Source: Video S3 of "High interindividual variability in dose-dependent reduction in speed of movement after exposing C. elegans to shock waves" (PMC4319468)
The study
The authors expose young adult C. elegans in liquid to pulses from a therapeutic shock wave device, as a model of blast-related mild brain injury, move them quickly onto agar plates, and measure their locomotion by video tracking.

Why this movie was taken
It shows how the tracking is done, using control worms. They are wild type (N2), about 0.9-1 mm long, on an NGM agar plate seeded with OP50 bacteria, seen through a dissecting microscope. There is no fluorescence: the colours are drawn by the WormLab software. Each tracked worm gets a number, and a green dot marks its mid-point; the paper does not explain the green body overlay or the yellow marks. Single panel. The study's videos were recorded for 1 min at 15 frames per second, with a field of about 10.7 by 8.0 mm; the timing of this exported copy is not stated. No clock or scale bar is printed, and the picture is framed differently in the first and last frames.

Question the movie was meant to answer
How do control worms move on the plate, and how does the software follow individual worms over time?

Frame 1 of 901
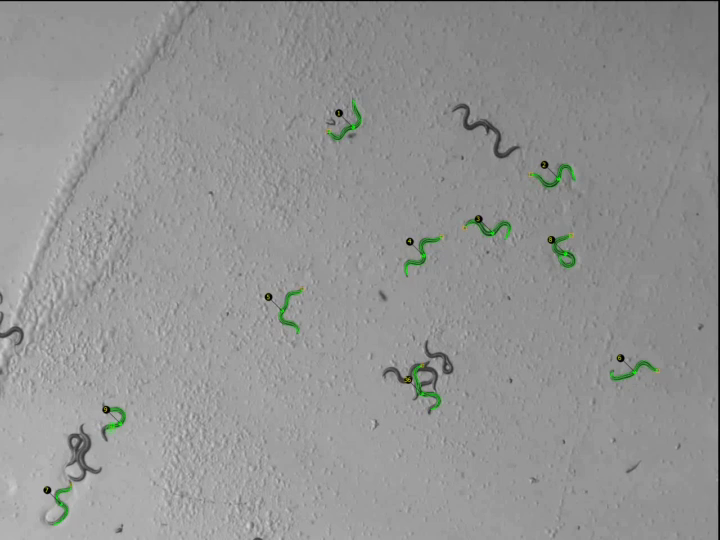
Each adult worm here is a sinusoidal crawler, and its posture shows which muscles are contracted. From other work, the worm lies on its side on agar, held down by a thin water film. Cholinergic motor neurons contract the body-wall muscle on one side, dorsal or ventral, while GABAergic neurons relax the opposite side. Stretch feedback helps pass each bend along the body, and command interneurons select forward or backward crawling.

These are unshocked controls, so they supply the baseline against which weakened or uncoordinated movement after shock waves would be judged. Most tracked worms hold smooth, alternating bends in S or shallow-wave shapes, as expected of working neuromuscular circuits, while worm 8 is folded into a tight loop, possibly a turn. One frame cannot give speed or direction.

The worms are spread over a granular surface bounded by a thick ridge, probably the OP50 lawn and its edge. Food matters because well-fed worms normally slow down on bacteria. Several worms touch or overlap: most of those in the tangles are unnumbered, as is a long dark shape near worm 2 that is probably two worms in contact. The software apparently needs a separate outline to assign a body and mid-point, though one numbered worm lies within the central cluster, where its identity is least secure.

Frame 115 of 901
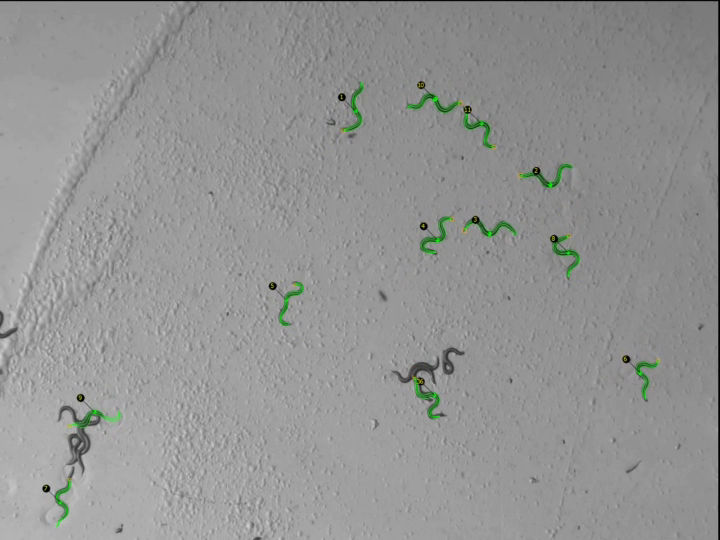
Most worms are making short back-and-forth moves, so bending is active but net travel is small. Worm 8 opens its loop, crawls off and leaves a looped imprint, then retraces toward where it started. Worm 3 shifts one way and returns, while worms 2 and 4 gain only a fraction of a body length. In other work, switching between the command interneuron sets for forward (AVB) and backward (AVA) crawling reverses the direction of bend travel along the body; that probably underlies these reversals. Worm 6 folds and ends up reoriented. Low net travel fits dwelling on food, though the recent transfer could also contribute.

The long shape near worm 2 was indeed two worms: they slide apart and become 10 and 11. Worm 9 instead crawls marked end first onto the lower tangle, across a worm that had reached out toward it. A body end then lengthens on the far side while worm 9's old place empties, so worm 9 has probably crawled straight through, but its overlay stays behind, partly on bare agar. Because yellow marks lead in some worms and trail in others, they alone cannot separate forward from backward crawling.

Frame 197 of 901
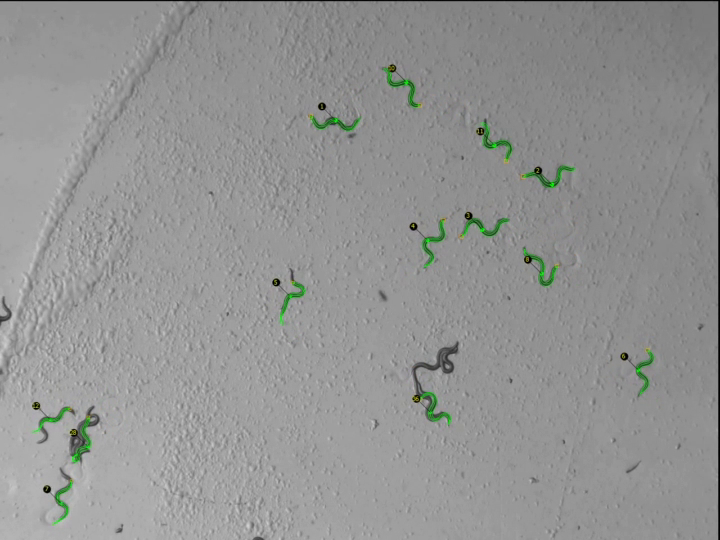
Several worms now change from shuffling in place to travelling, mostly after a turn or a switch in direction. Worm 8 coils into a deep bend, then crawls off on a new heading with its unmarked end leading. In other work, head motor neurons such as SMD and RIV drive such steep turns; that is probably happening here. Worm 1 steers through a right angle with its marked end leading, and its trailing body passes through the same curve, as expected when each segment repeats the bend ahead of it. Worm 10 edges toward worm 11, then backs off the opposite way, while worm 11 moves away from it; touch could contribute, but this is not tested.

Worms 2, 3 and 4 stay nearly in place. In worm 4 the unmarked tip swings while the midbody holds still, possibly head foraging.

The body emerging on the far side of the lower tangle, probably worm 9, comes free and is renumbered 12, so passing through contact breaks identity. Worms in the central cluster slide along each other until it is drawn into an upper and a lower group. Worm 12's overlay leaves the body and omits a whole curved end, and worm 5's misses a tip, so their bends and mid-points are unreliable.

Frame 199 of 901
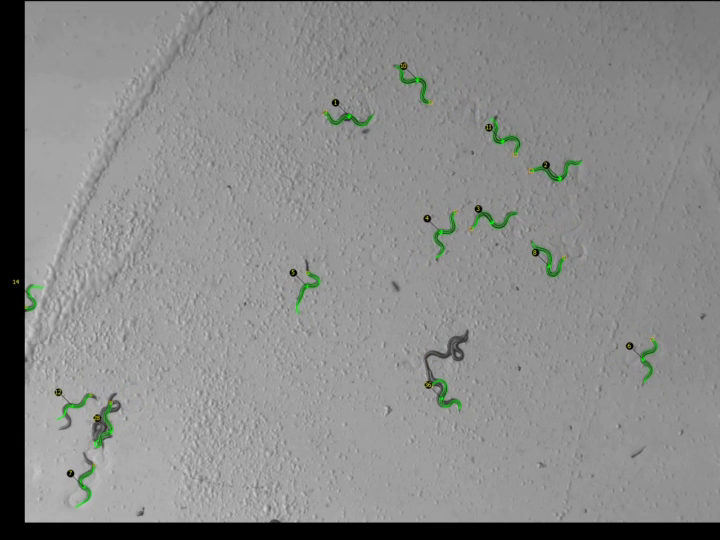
The worms barely moved over these two frames. Worms, debris and the lawn ridge shift together because the picture is reframed and slightly shrunk, so the shift is not crawling. Each body keeps almost the same bends. If each movie frame is one recorded frame, only about 0.13 s passed, a small part of a crawling cycle, which in other work takes roughly two seconds or more on agar. The muscle contraction pattern would hardly change in that time.

The worm at the lawn's edge now gets number 14, although the field boundary cuts off part of its body. One end of its overlay reaches over the ridge with no clear body beneath it, so the software is probably fitting a whole worm to a partial outline. The reframing comes with this fit: it opens an empty margin beyond the camera field on that side, and worm 14's label is drawn there.

Worm 12's overlay still omits a curved end, and worm 7 also lacks one end. Bend and mid-point values from these three are unreliable here.

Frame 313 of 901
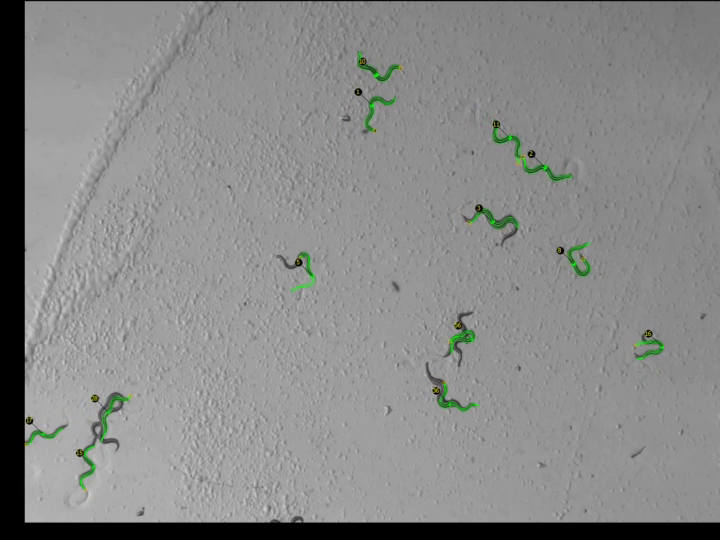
The worms keep alternating short runs with sharp turns. Worm 8 reverses to lead with its marked end, briefly gives ground, then leads marked end first again and leaves a thin track behind its other end. It then switches: the unmarked end does not follow that track back but sweeps round in a tight U until it meets the withdrawing marked end. In other work, a reversal followed by a steep head bend that slides along the body is an omega turn (PMC3614513), so if the unmarked end is the head, worm 8 is probably making one. Worm 6, renumbered 16, bends into a hairpin whose outcome is not yet visible. Worm 10 travels about half a body length with its unmarked end leading, then slows near worm 1, which has swung onto a new heading.

Worm 4, renumbered 13, crawls marked end first along worm 3 until only number 3 remains on two adjoining bodies. This weakens the earlier head-foraging reading of its unmarked tip, unless it is now backing. Worms 2 and 11 also meet end to end, while the central cluster splits into two separate groups. N2 worms normally aggregate little because of their NPR-1 variant, so chance meetings, with the water film holding bodies together, are probable.

Worm 7 reaches the lower tangle as number 15 with its marked end switched, so the mark does not reliably follow one body end. Worm 14 leaves the field. Worm 5's overlay lies partly on bare agar and misses its turning end.

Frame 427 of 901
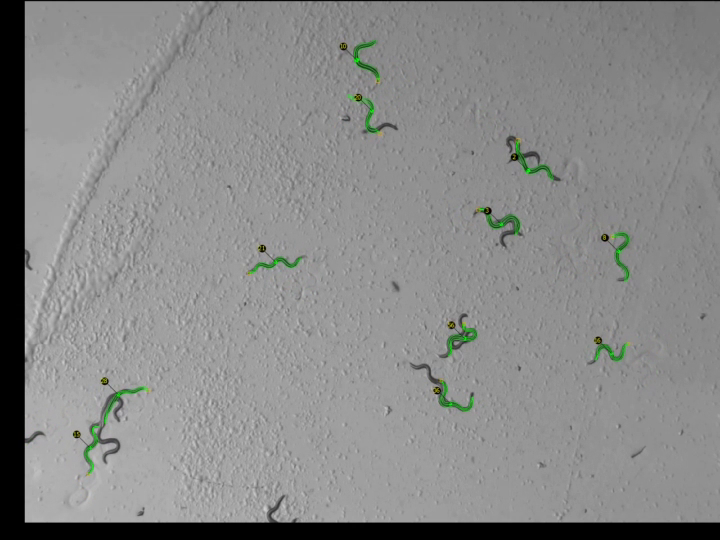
Both sharp folds open with the unmarked end leading. Worm 8 completes its U: the unmarked end runs out on a course nearly opposite to the one it held before the reversal, while the marked end withdraws along the same curve. That outcome supports the omega-turn reading, since in other work such a turn follows a reversal and sends the worm back the other way (PMC3614513). The leading end then bends steeply again and sets another heading. A command-circuit switch followed by a ventral bend would explain this, but head and ventral side cannot be identified here. Worm 16 opens its hairpin and crawls out unmarked end first, gaining more than half a body length and leaving a looped imprint.

Worm 5 crawls away in a regular, shallow wave and is reacquired as number 21, with the overlay back on its body. Worm 1, now 20, has a leading end outside its overlay.

Worms 3 and 4 remain side by side, with little net travel. Worm 11 loses its number and slides across worm 2, whose overlay probably now joins parts of both. Contact therefore compromises posture as well as identity.

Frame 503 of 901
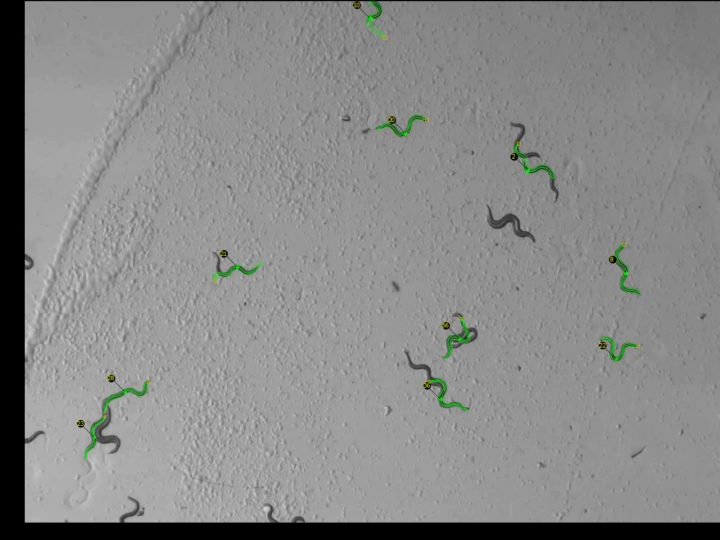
The two worms that shared number 3 now lie alongside each other with matching bends, so they look like one thick crawler, and the software drops their number. In other work, touching C. elegans fall into step because their bodies physically obstruct out-of-phase bends; that is probably happening here, helped by the water film, though mating has not been excluded. Worms 2 and 11 instead keep sliding, extending beyond a nearly unchanged overlay that therefore hides their movement.

Among separate worms, 10 crawls partly out of the field, and the rear of its overlay stays behind on bare agar. Worm 20 completes its turn and runs marked end first. Worm 21 also runs marked end first, then bends its leading end sharply outside the overlay. Worm 16 edges forward, backs up, then edges forward again, becoming 22 although isolated. Contact is thus not needed to lose identity. Worm 8 shuffles before moving unmarked end first. The baseline remains a mixture of runs and brief reversals.

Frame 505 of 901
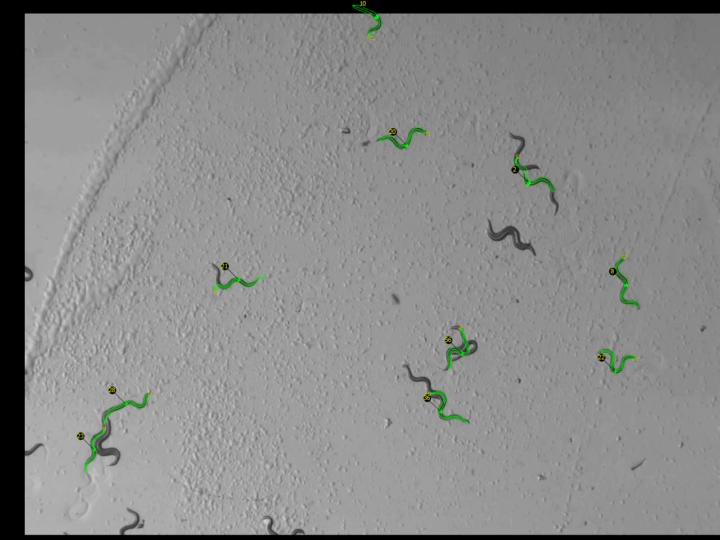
Over these two frames, the worms barely crawled. Nearly every body keeps its bends while worms, debris and the lawn ridge shift together, again because the picture is reframed. At about 0.13 s, if each movie frame is one recorded frame, body-wall muscles would complete only a small part of a crawling cycle. The two side-by-side worms still have matching bends, but so short a look cannot show whether their muscle waves are truly in step.

The apparent exception, worm 10, is a tracking correction. The software pulls the overlay off the bare agar, refits the visible body and draws the rest outside the recorded field, in the margin the reframing opens. Relative to the plate, its mid-point jumps about a quarter of a body length. Using the stated field size and frame rate, that is about 1.8 mm/s, several times faster than usual agar crawling, so it would create a false speed spike in the control baseline unless filtered out.

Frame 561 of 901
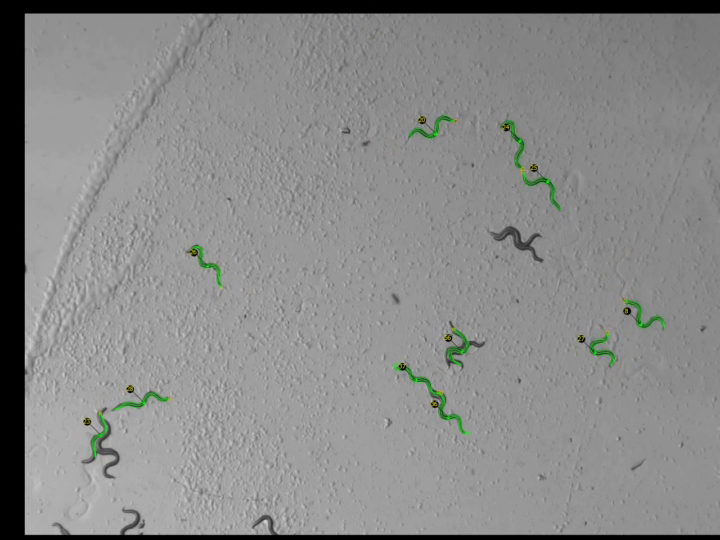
Contact is loosening as individual worms crawl or bend away. One worm leaves the tangle near the lawn edge marked end first. The side-by-side pair splits at one end while the joined region keeps matching bends. That fits mechanical constraint along the contact, but the pair barely travels, so shared waves remain unproven.

Worm 8 makes the clearest run: unmarked end first, it leaves a thin curved track, showing each segment following the one ahead. Its mid-point covers about 0.6 mm; at the stated scale and frame rate that is about 0.17 mm/s, ordinary agar crawling. Worm 20 gains about half a body length.

Worm 22 hooks its leading end sharply back, a steep turn probably driven by head motor neurons if that end is the head. The overlay meanwhile runs onto bare agar, then refits as 27 with the mark switched to the other end. Worm 21 is likewise refitted with its mark reversed. Worms 2 and 11, now end to end, become 24 and 25, while 10 leaves the field.

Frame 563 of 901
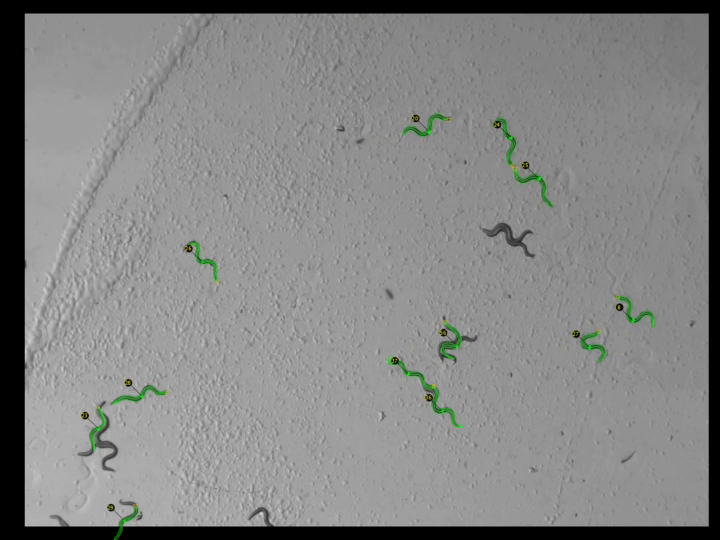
The worms have barely crawled over these two frames. Most keep their bends while bodies, debris and the lawn ridge shift together, so the displacement again comes from reframing, and the muscle contraction pattern has had little time to change. Worm 8's leading end may advance by a few hundredths of a body length, consistent with its run continuing. Worm 27's unmarked end curls slightly inward, so bending may be progressing there, but this is close to the fitting error.

The paired worms keep the same split end and matching bends, which adds no evidence for shared muscle waves.

The main change is in tracking: the curved worm at the lower field boundary gains a number, apparently 29. Its overlay covers one side of the visible bend, misses the other end and continues beyond the recorded field. As with worms 10 and 14, the software is probably completing a partial body, so its posture and mid-point are not yet reliable locomotion measures.

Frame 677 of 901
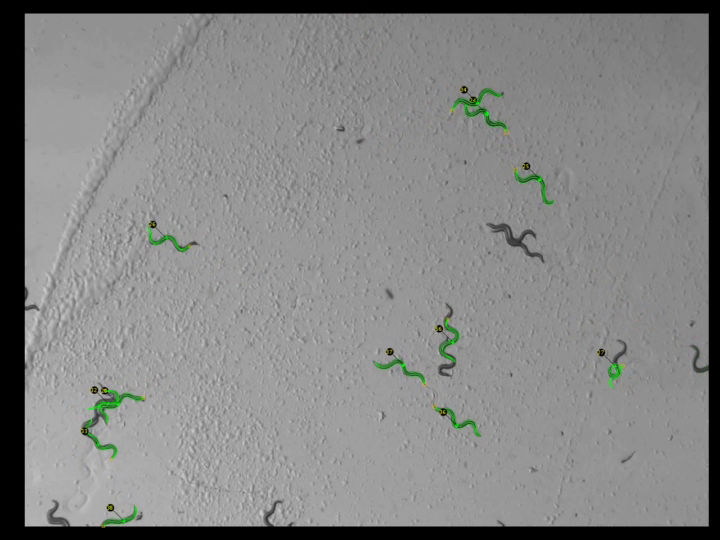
Contacts are being broken and remade as worms switch between short runs and reversals. Near the lower tangle, worm 32 crawls marked end first onto the rear of worm 28, and worm 28 then backs along its own path, so both sides rebuild the contact. The two end-to-end pairs part instead: worm 24 moves off from 25 unmarked end first and soon overlaps worm 20's body (now 34), while the pair below the central cluster, 36 and 37, pulls apart in opposite directions. In other work, touch neurons evoke reversal when the head is touched and forward crawling when the tail is; either could explain the partings, but contact preceded separation by seconds, so timing gives little support. Worm 28 backed toward the worm touching it, so simple avoidance of touch does not explain its reversal.

Worm 8 sustains its run to the field edge, still at roughly 0.17 mm/s at the stated scale and frame rate. Worm 26 curves toward the lawn edge. Worm 27 runs briefly, then coils tightly, probably a reorienting turn, but its overlay shrinks onto the coil and omits the extended end. The unnumbered side-by-side pair hardly travels.

The tangle is briefly resolved into separate bodies, then re-forms with overlays lying across several worms.

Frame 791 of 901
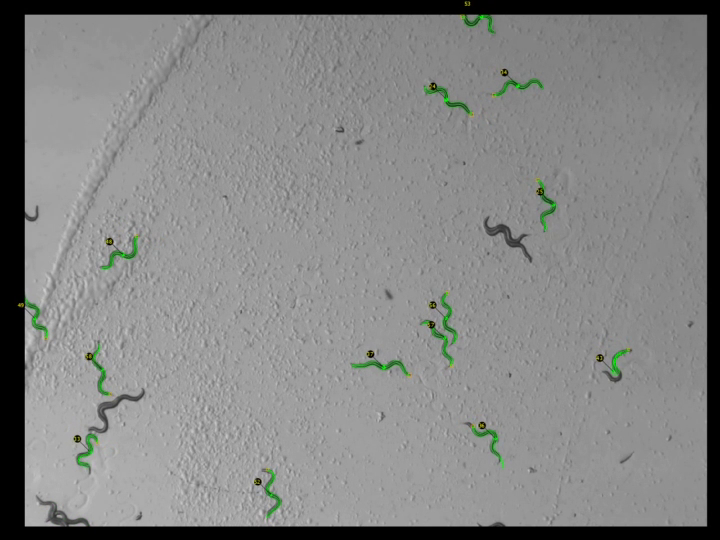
Most contacts now resolve as each worm crawls out of the overlap under its own muscle wave. Worms 24 and 34 glide apart, both unmarked end first, so the film's adhesion does not hold them. Worms 36 and 37 keep separating, 36 at a net 0.08 mm/s at the stated scale and frame rate, about half worm 8's speed and consistent with slowing on food. Worm 8 itself leaves the field. In the central cluster, the body under one overlay separates into two worms, 56 and 57.

Worm 27, now 43, uncoils but bends deeply again almost in place, which weakens the earlier reading of a reorienting turn; its overlay still omits one end and its mark flips. In the unnumbered side-by-side pair, the shorter branch of the fork draws in while a single tip emerges beyond the partner at the opposite end. The worms are therefore probably sliding lengthwise past each other, with bends still matched where they touch, though the pair as a whole barely travels.

Worm 58 emerges from the lower tangle and worm 33 comes free of it, while two worms touch at the lower boundary. Numbers 24, 25, 34, 36 and 37 appear to persist, whereas the worm near the lawn edge becomes 48.

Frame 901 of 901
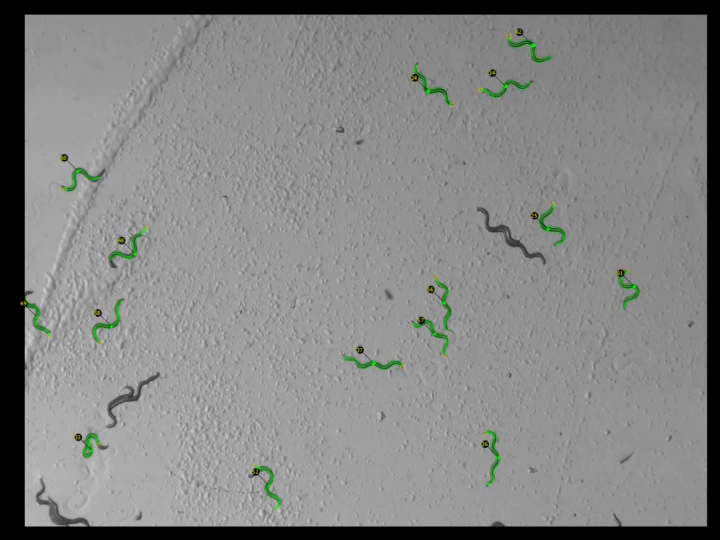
Runs, brief reversals and steep turns continue to the end. Worm 43 (now 61) uncoils and runs marked end first for over a body length, about 0.18 mm/s at the stated scale and frame rate, so the reorienting-turn reading regains support. Worm 58 swings its unmarked leading end through a right angle, and the bend then passes back along its body. Worm 34 advances, then backs up marked end first, while worm 33 folds into a loop.

Worm 60 crawls in from beyond the ridge at about 0.15 mm/s, leaving a wavy track and just reaching the probable lawn edge. Any slowing on food cannot be judged yet, and worm 61 runs as fast inside.

The side-by-side pair lengthens from about 1.0 to 1.4 mm, well over one worm, as the fork's short branch is drawn almost completely in. The two bodies are sliding further past each other while keeping matched bends where they still touch. In the lower tangle, two touching bodies bow apart and then close again, so contact does not keep bends matched.

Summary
Times assume one movie frame per recorded frame at 15 frames per second, which makes the 901 frames the stated minute. Each worm crawls by sending alternating dorsal and ventral muscle contractions along its body. In other work, motor neurons and stretch feedback sustain this wave, while command interneurons select forward or backward movement. At 0-8 s the worms bent actively but mostly shuffled. From 13 to 28 s they mixed short runs, reversals and sharp turns; worm 8 reversed, closed a tight U and left almost the opposite way, a sequence like an omega turn. By 34 s, two touching worms lay with matching bends. Worm 8 then ran at about 0.17 mm/s, reaching the field edge by 45 s and leaving soon after. Between 45 and 60 s many contacts loosened, though some re-formed. Worm 61 uncoiled and ran, and worm 60 reached the ridge, probably the lawn edge. No progressive loss of movement was visible across these controls.

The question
The movie answers it partly. Control worms clearly crawl in waves, pausing, reversing and turning between runs (frames 115-427 and 561-901). The software gives each recognised outline a number and mid-point; worm 8 keeps its number until it reaches the field edge. Contact and tight bending break tracks: worm 9 probably crossed a tangle and came out as 12, and one isolated worm passes through 6, 16, 22, 27, 43 and 61. Overlays omit ends (199), cross bare agar or extend beyond the field (503, 563), and yellow marks switch ends, so forward crawling is not securely separated from backing. The picture is reframed when overlays are fitted beyond the field (199, 505, 563), which shifts the whole plate, and one such refit would read as about 1.8 mm/s. Typical control speed and the effect of shock waves cannot be judged.

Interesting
Crawling strategy varies among worms sharing a plate. Net speeds ranged from little travel to about 0.18 mm/s, even inside the probable lawn. This could reflect roaming and dwelling states, uneven food or recovery from transfer. The difference is clear; its cause is uncertain. Longer recordings with mapped bacteria and varied rest times would separate these.

One pair stayed together from about 34 to 60 s with matching bends along the contact, hardly travelling as a unit while the two bodies slid lengthwise past each other, from about 1.0 to 1.4 mm end to end in the last 7 s. Bodies may constrain each other's waves, but true synchrony is unproven, and another touching pair bowed apart. Fast imaging of both midlines, varying the water film and pairing normal with slow-bending mutants would test this; sexing the worms would address mating.

Several worms backed along their own curves, including worm 28 toward the worm that had crawled onto its rear. Retracing may reflect reversed body waves guided by the groove in the agar. Retracing is fairly secure; groove guidance is a guess. Smoothing tracks before reversal, with head identity and AVA activity recorded, would test it.

